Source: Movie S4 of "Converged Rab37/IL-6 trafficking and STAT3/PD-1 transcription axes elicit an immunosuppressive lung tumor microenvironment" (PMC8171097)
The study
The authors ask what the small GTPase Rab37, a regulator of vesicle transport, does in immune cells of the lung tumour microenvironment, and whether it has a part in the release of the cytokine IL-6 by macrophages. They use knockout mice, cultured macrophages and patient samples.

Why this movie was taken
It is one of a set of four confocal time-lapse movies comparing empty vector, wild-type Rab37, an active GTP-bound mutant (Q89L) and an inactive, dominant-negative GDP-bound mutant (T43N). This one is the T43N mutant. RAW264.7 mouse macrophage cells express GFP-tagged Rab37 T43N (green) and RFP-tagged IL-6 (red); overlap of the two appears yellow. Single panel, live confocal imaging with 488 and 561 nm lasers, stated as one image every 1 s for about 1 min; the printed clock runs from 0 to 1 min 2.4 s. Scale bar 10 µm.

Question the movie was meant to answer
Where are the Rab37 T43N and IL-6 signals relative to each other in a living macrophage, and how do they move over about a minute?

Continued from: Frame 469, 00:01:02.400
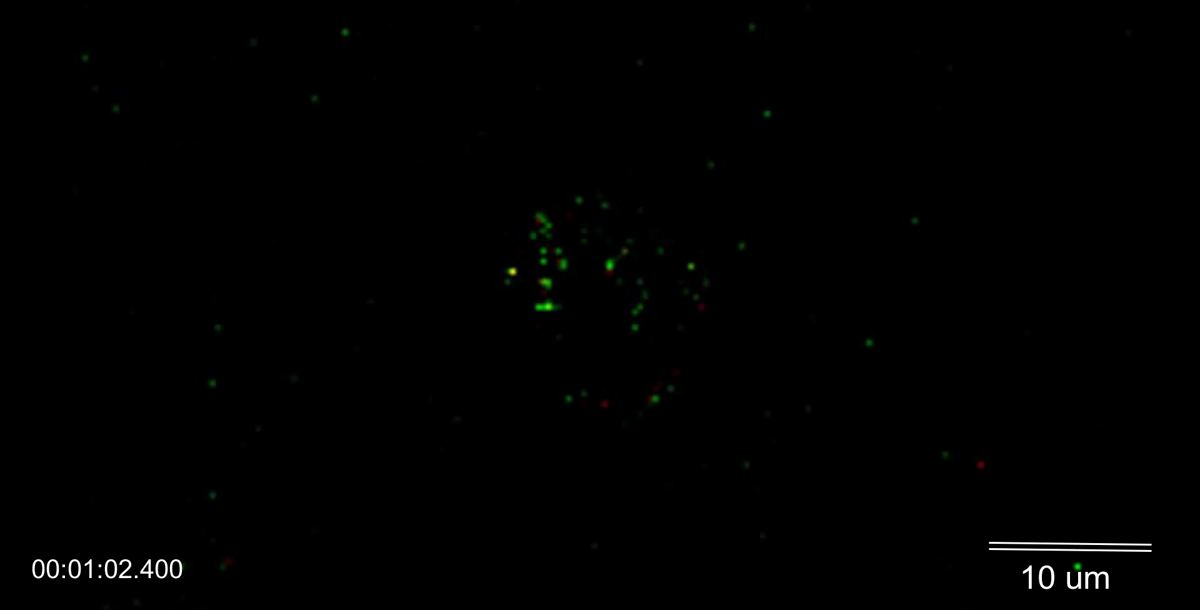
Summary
Macrophages send newly made IL-6 through the Golgi and recycling endosomes to the plasma membrane (PMC4209870). Active, GTP-bound Rabs generally help move, tether and fuse such carriers; T43N biases Rab37 toward the GDP state. In this RAW264.7 macrophage, both proteins surround a dark area, probably the nucleus, from 0 to 62.4 s. IL-6 is richest in a cluster on one side, perhaps near the Golgi, and Rab37 T43N also forms an inner arc with little IL-6.

Single dots turn over with every scan and mostly behave like sparse sampling of dim compartments. A few sites last. One deep in the cluster carries both labels in nearly every image. One at the cluster's outer edge is intermittent at first, holds both from about 41 to 56 s and ends mixed. On the far flank, IL-6 and the mutant appear by 8.4 s, shift together by about 0.6 µm between 29 and 32 s, lie about 1.2 µm from their start by 45 to 54 s, and fade together by 56.4 s. The deep site barely moves. No IL-6 carrier makes a traceable run to the cell edge.

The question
The movie answers partly. In single images most dots carry one label, but each image holds too little signal to judge this. Averaged over the minute, the brightest IL-6 sites also contain Rab37 T43N, whereas the inner arc has Rab37 with little IL-6 and a lower-border spot has IL-6 with little mutant. The correlation between the labels rises from about 0.42 in single images to 0.76 in the average. Apart from the far-flank compartment, the lasting sites move little, and their second-to-second changes in balance are no more coordinated than independent fluctuation, so they do not show vesicles meeting and parting. A shared membrane cannot be told from packed vesicles. Images arrive every 1.2 s, each blending about two scans, too slow to follow fast carriers.

In single images, overlap in T43N (0.42) resembles empty vector (0.44) and is below wild type (0.70) and Q89L (0.66). The averages lie closer together (0.76, 0.73, 0.84 and 0.89), and T43N and empty vector are noisier, so part of the difference is signal strength. With one movie of each, an effect of T43N is not established, and neither secretion nor its block is shown.

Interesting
First, the far-flank compartment moves and fades with both labels together. This favours a shared compartment, or vesicles bound together, over chance neighbours. Confidence is moderate for the joint movement and low for identity; replacement by a second compartment remains possible. Faster volumetric imaging with Golgi and recycling-endosome markers would test this.

Second, double-labelled spots also occur in the empty-vector cell, where GFP carries no Rab37. Some overlap may therefore be autofluorescence, channel crosstalk or unspecific GFP. GFP dots alone also cannot show membrane-bound mutant, since a sparse cytosolic pool would look dotted. Confidence is high that this control matters, low about which cause applies. Untransfected and single-label cells, membrane fractionation and photobleaching recovery would help.

Third, the cell's IL-6 signal is steady for about 47 s, then averages about 17% lower in the last quarter, while Rab37 hardly changes. IL-6 falls more in the wild-type and Q89L movies but not in empty vector. Bleaching of RFP or focal drift is likelier than release; confidence in export is very low. A bleaching control and IL-6 assays of the medium could separate these.

